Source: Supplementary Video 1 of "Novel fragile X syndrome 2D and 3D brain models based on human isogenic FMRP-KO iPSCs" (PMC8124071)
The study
The authors knock out FMR1, the gene silenced in fragile X syndrome, in a male human iPSC line (WTI), and compare cortical cultures and brain organoids made from knock-out and parental (wild-type) cells.

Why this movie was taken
It is one of two example recordings of spontaneous calcium activity in 2D cortical cultures at about day 70 of differentiation. The cultures are mixed and can contain neurons, progenitors and glia. Cells are loaded with Fluo-4 AM, a calcium dye (grey, brighter when calcium rises), and filmed by widefield fluorescence through a 10x objective at room temperature. No agonist is described for these spontaneous recordings. The caption does not give the genotype: Video 1 may be wild-type and Video 2 knock-out, but this is not stated. Single panel. The paper states 4 Hz sampling for 5 min and a field of 260 x 200 µm; the file has 1200 frames but only about 400 distinct, so real time per frame is uncertain. No scale bar or clock.

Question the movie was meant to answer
Do cells in the culture show spontaneous calcium changes, and if so, in which cells, how fast, how often and with what coordination?

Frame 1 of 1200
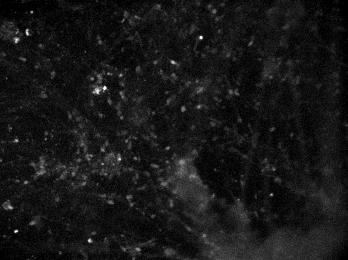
This is a mixed human cortical culture, about 70 days into differentiation, in which neurons, progenitors and glia may sit together in a network they built themselves. Such cells normally hold cytosolic calcium near 100 nM by pumping it out or into the ER. In neurons, firing opens voltage-gated calcium channels, giving a fast rise and a slower decay; progenitors and glia more often release calcium from IP3-sensitive stores, in slower events that can spread between neighbours. Fluo-4 reports both, so kinetics and coordination will have to suggest the cell type. FMRP, lost in the knock-out, regulates translation of many synaptic proteins and affects ion channels, so its absence could alter excitability, but this culture's genotype is not stated.

Most cells now look quiet: small bodies, scattered or in loose clusters, glow only faintly, as expected at resting calcium. A few thin processes cross between them, and a thicker cell mass beside a nearly signal-free gap gives a diffuse glow, probably from cells stacked out of focus. A few compact cells are far brighter. They could be caught mid-transient, heavily dye-loaded, or dying with calcium overload; only a rise and fall would show activity, and one frame cannot.

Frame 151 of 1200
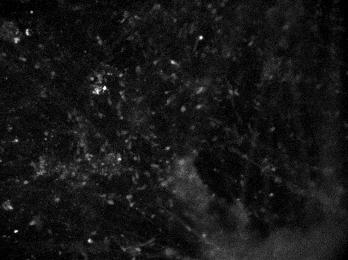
Many individual cells are already raising and clearing their calcium on their own schedules, with no shared event across the culture. The clearest is a small cell between the brightest cluster and the speckled group of cells below it. It is barely visible at first, peaks near frame 23, returns close to background by about frame 55 and fires again near frame 91, before resting at frame 151. A cell touching it fires near frame 75, between its two events, and cells at the upper margin of the speckled group fire two or more times as well.

At the nominal rate (0.25 s per frame), calcium rises within about 1 s and falls by half in about 4 s, almost the same each time. Such an abrupt rise with smooth clearance would fit a short burst of firing in a neuron, or all-or-none IP3-driven store release in a progenitor or glial cell. The decay is too long for one action potential's calcium alone, although Fluo-4 prolongs it somewhat. Neighbours do not follow in sequence, so there is no sign of a spreading wave.

The brightest compact cells only lose signal smoothly, as dye bleaches, without transients. This argues against their being caught mid-transient; heavy dye loading or poor health is more likely. A few dimmer cells in the same cluster do cycle.

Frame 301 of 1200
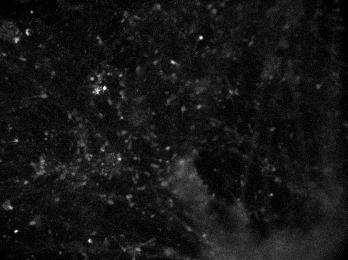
Separate cells keep cycling their calcium on their own schedules. The cell between the brightest cluster and the speckled group fires near frame 163, rests from about frame 205 and fires again near frame 281. Such recovery argues for a living cell that clears its calcium and can respond again. At the nominal rate its intervals so far range from about 17 to 30 s, an irregular rhythm that could come from bursts of firing or from IP3-driven release and store refilling.

At the upper edge of the speckled group, another cell fires near frames 179, 227, 263 and 297. Its intervals shorten from about 19 s earlier to about 9 s, so it is cycling faster rather than staying raised. A small soma above the dense mass, silent until about frame 250, rises sharply near frame 258 and decays towards background by frame 301.

Far from these, a soma and its faint process light up together near frame 291, soma and neurite rising within about half a second of each other. Near-simultaneous filling along a thin process fits electrical spread opening calcium channels, so this cell is neuron-like, though unproven. Neighbours do not join in, so coordination is still lacking, and the steady brightest cells again look inactive.

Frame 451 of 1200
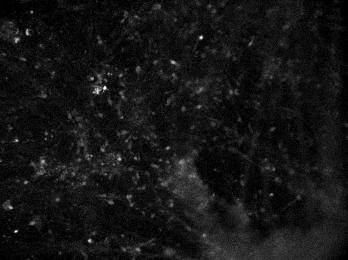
A calcium signal now travels slowly through one long process curving along the edge of the signal-free gap. The signal starts near frame 327 partway along the process, close to its soma, then spreads both ways: the soma rises modestly by about frame 340, and the far end beside the dense mass is reached by about frame 350. It has largely faded by frame 380. At the nominal rate the far end lags by about 5 s, whereas an action potential would cover this length in milliseconds. A regenerative calcium wave through the ER, perhaps in a radial glia-like progenitor, fits best; slow build-up during repeated firing is possible. A start in the process means that the soma need not be the trigger.

Beyond the gap, a small cell brightens near frame 445, and the signal is moving into its slender process by frame 451. The process-bearing soma bright at frame 301 cleared by about frame 380 and fires again from about frame 433, still bright at frame 451. The repeatedly active cell below the brightest cluster fires near frames 339 and 429.

The speckled group's edge cell keeps firing, about every 8–13 s, and no longer clears fully between peaks, so repeated release or entry is outrunning clearance. A soma at the top of the dense mass also rises by frame 327 and dims by frame 401. These rhythms remain unsynchronised.

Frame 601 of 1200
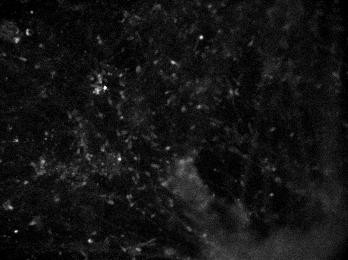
Calcium activity stays local, with many cells switching on and off independently while others hold steady. Beyond the signal-free gap, the farther stretch of the slender process peaks near frame 470, about 5 s after the small soma, then fades by frame 501. The delay suggests a slow signal moving outward from the soma, unless this stretch belongs to an aligned neighbour.

At the far edge of the culture, a quiet cell becomes active: a process below its soma rises first, near frame 532, the soma follows by about frame 547 and the process on the opposite side by about frame 554. The soma peaks near frame 562 and is fading by frame 601. At the nominal rate the soma takes about 9 s to lose half its signal. This ordered passage from one arm, through the soma, into the other fits a regenerative wave of store release; sustained firing is possible, but should fill both thin arms at similar times.

The repeatedly active cell below the brightest cluster fires once, near frame 543, as strongly as before but after a pause of nearly 30 s, so its timing is irregular. A soma just above the dense mass instead rises and falls by a modest amount about every 10 s. The speckled group's edge cell still cycles on a partly raised baseline, which argues against simple dye retention. No network burst or culture-wide wave appears.

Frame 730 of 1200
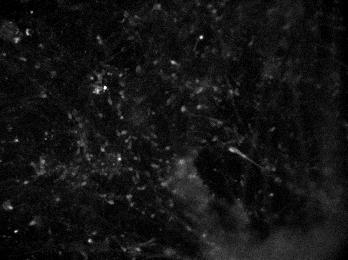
Elongated cells with long processes become active, three of them one after another beside the signal-free gap, and calcium moves along each cell over seconds. In the first, farthest above the gap, the soma rises near frame 617 and the process that points away from the gap follows by about frame 629; both are near background by frame 665. The second, closer cell rises near frame 665, and the signal then runs out both processes, reaching their ends about 4–5 s later. A compact cell at the end of one then shows its largest rise so far, after smaller ones of its own; contact is possible, but so are coincidence and overlap with the process end. The third cell, at the gap's edge, rises near frame 710 and its signal is still advancing along the process at frame 730.

The bipolar shape suggests immature neurons, but radial glia-like progenitors look similar. Each soma rises in about 1–3 s and loses half its signal in about 6–10 s. This slowness, with the delay along the processes, favours propagating store release, though prolonged firing is not excluded.

Onsets about 11–12 s apart are far too slow for direct synaptic relay. A slow local messenger such as ATP is possible, as is chance. Elsewhere the usual small cells keep firing at unrelated times, so this is at most local coordination.

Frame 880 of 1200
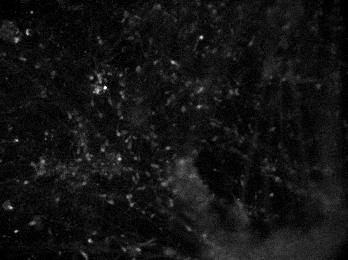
The first elongated cell, above the gap, fires a second time, about 34 s after its earlier event, and now its calcium travels the other way. Its process, already faint at frame 743, fills towards the soma, which rises near frame 755; before, the soma had led. Such a reversal means that the trigger site is not fixed, and that the lead of soma or process cannot come only from how fast a thin compartment fills. Its distal process dims first and both parts are near background by frame 805. Since this is the same cell firing again, the three earlier events did not simply sweep towards the gap, which weakens but does not exclude a shared messenger.

Meanwhile the third cell's signal reaches far along its process by about frame 744, some 8 s after its soma rose, and is nearly gone by frame 780. From about frame 790 a curved process lights, then a fine line leading from it, then by frames 798–808 a bent, elongated cell at its end. This could be one branched cell or a signal passed at a contact.

Another elongated cell lights at the far edge near frame 820, and a thin process beyond the gap lights near frame 870 and is still visible at frame 880. A small cell touching the repeatedly active one settles into a sustained rise by frame 880. Small round cells continue firing independently, and no network burst appears.

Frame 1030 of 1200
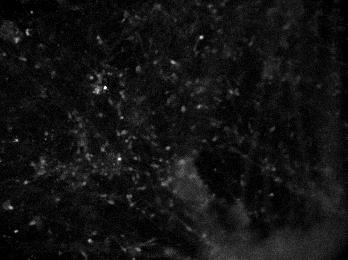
A long cell at the far end of the signal-free gap produces a calcium signal that spreads out along its process. Quiet at frame 880, it starts to rise on the side of its soma away from the gap near frame 894, fills the soma by frame 898, and sends a front along the gap edge that reaches the dense mass near frame 918. By frame 930 the soma has dimmed while the thin process is still lit, and all of it is near background by frame 955.

At the nominal rate the front needs about 5 s, roughly 6 µm/s if the stated field is right, and faster if it is larger, as somata only about 4 µm wide on that scale suggest. An action potential would cross in milliseconds, so a calcium wave regenerated by store release, perhaps in a radial glia-like progenitor, fits better; a neuron that fired repeatedly, with slower distal build-up, is still possible.

The course matches the process that lit from frame 327. That earlier signal began within the process and barely raised the soma; this one begins at the soma end and fills it strongly. One cell therefore seems able to start a wave at different sites.

Neighbours do not follow. Small cells elsewhere, including the repeatedly active one below the brightest cluster near frames 909 and 1023, keep their own timing, so activity is widespread but uncoordinated.

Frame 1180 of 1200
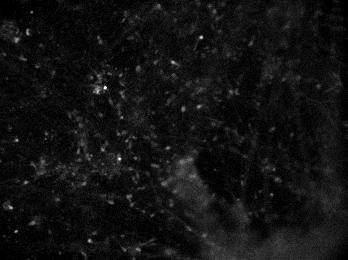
The culture keeps signalling cell by cell, and a long process below the dense mass now carries another slow calcium front. The signal appears near frame 1032 at a bend in the process and in its short side arm, moves past a spindle-shaped, soma-like swelling by about frame 1050 and reaches the far stretch by about frame 1070. The side arm, lit first, has largely faded by frame 1081 while the swelling clears more slowly. At the nominal rate the front takes nearly 10 s, slower than the front along the gap edge. Store release that regenerates along a glial or progenitor process fits; a neurite filling slowly during repeated firing is less likely but possible.

The repeatedly active cell between the brightest cluster and the speckled group fires again near frame 1131, with the same quick rise and a decay of several seconds. Its intervals through the recording have varied between about 14 and 30 s, so it reliably clears and reloads its calcium without a fixed clock. Its neighbour stays on a raised plateau.

Across the culture, dozens of cells have now fired more than once, typically about 10–60 s apart, yet their peaks do not line up beyond chance. The system so far behaves as many independent oscillators plus occasional slow waves within single elongated cells, without a network burst. Cell identity and any effect of FMRP loss remain unresolved without markers, genotype or a blocker such as TTX.

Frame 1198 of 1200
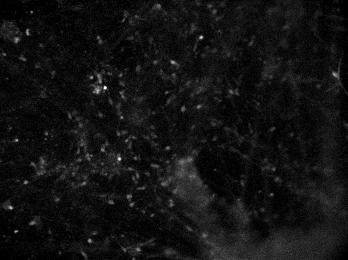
The branched cell at the far edge of the culture fires again just before the recording ends, about 160 s after its first event, and its calcium takes the same route. Processes on the lower side are lit first, by about frame 1181; the soma passes half its rise near frame 1186 and is near maximum by frame 1189; the process on the opposite side follows by about frame 1193. The soma is still bright at frame 1198. At the nominal rate it rises in about 1.5 s and then holds for at least 2 s; the decay is not recorded.

Thin processes fill faster than a soma, but here one thin process leads and another lags, in both events, so size alone cannot explain the order. Calcium probably starts in the lower processes and travels through the soma. In astrocytes of adult mouse hippocampus, calcium signals also tend to run from fine processes to the soma over seconds [PMC11089000]. That makes an astrocyte-like cell plausible, although a multipolar neuron driven through one set of dendrites remains possible.

A small cell in the brightest cluster also begins one of its repeated transients, while a soma above the dense mass fades. Nearby cells do not follow the branched cell, so activity stays local to the end.

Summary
In this mixed cortical culture, cells hold cytosolic calcium low by pumping it out or into the ER, and many transiently raise it through channel entry, store release or both. Fluo-4 shows two kinds of activity (times assume frames spread over 5 min). Throughout, dozens of small cells fired repeatedly and out of step; one below the brightest cluster fired 13 times at irregular intervals of about 14–30 s. Occasionally, elongated or branched cells produced slow signals that travelled within one cell. Around 82–95 s and again 223–239 s, a wave ran along the same long process beside the signal-free gap. From about 154 to 182 s, three elongated cells near that gap rose in turn, and the first fired again near 189 s. Near 258–268 s a front passed along a process below the dense mass. A branched cell at the far edge fired near 137 s and again from 296 s, still bright at the end. The brightest compact cells only lost signal smoothly, as dye bleached, so they were probably dye-loaded or unhealthy.

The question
Largely answered, except for cell identity. Spontaneous calcium changes clearly occur. About 80 sites, mostly small round cells, showed repeated transients with quick rise and slow decay, usually 10–60 s apart (median about 23 s); the best-measured rose in about 1 s and halved in about 4 s. Elongated and branched cells fired only once or twice; their somata rose in about 1–3 s and halved in about 6–10 s, and the signal took 4–10 s to cross their processes. Peaks did not coincide across the culture more than chance, and no network burst or culture-wide wave appeared; the sequence at 617–730 only hints at local coordination. Brief spikes and weak coupling could be missed. Alternate file frames all differ, which supports the stated 4 Hz without proving it. Morphology and kinetics suggest neurons, progenitors or glia without separating them, and unknown genotype prevents any conclusion about FMRP loss.

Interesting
First, slow waves within single cells started at different places. The long process by the gap lit from its middle at frame 328 but from the soma end at frame 894; the elongated cell above the gap led with its soma at frame 617 and with its process at frame 743. This fits regenerative store release with several trigger sites better than somatic firing. The directions are clear, the mechanism is moderately likely. Faster imaging with TTX or an IP3-receptor blocker, then SOX2, GFAP and MAP2 staining, would test it.

Second, the branched cell used the same route twice, from its lower processes through the soma to the opposite one (frames 532–554 and 1181–1193). Local input to those processes is a likely cause. Astrocytes in mouse hippocampus show a similar process-to-soma order [PMC11089000], but a neuron remains possible. Local glutamate or ATP, followed by staining, could decide.

Third, a cell at the speckled group's edge shortened its intervals from about 19 to 8–9 s (frames 103–365) and then cycled on a raised baseline. Store leak, rising excitability or stress under illumination could explain this; confidence is low. Repeating the recording at lower light, with and without TTX, would help.

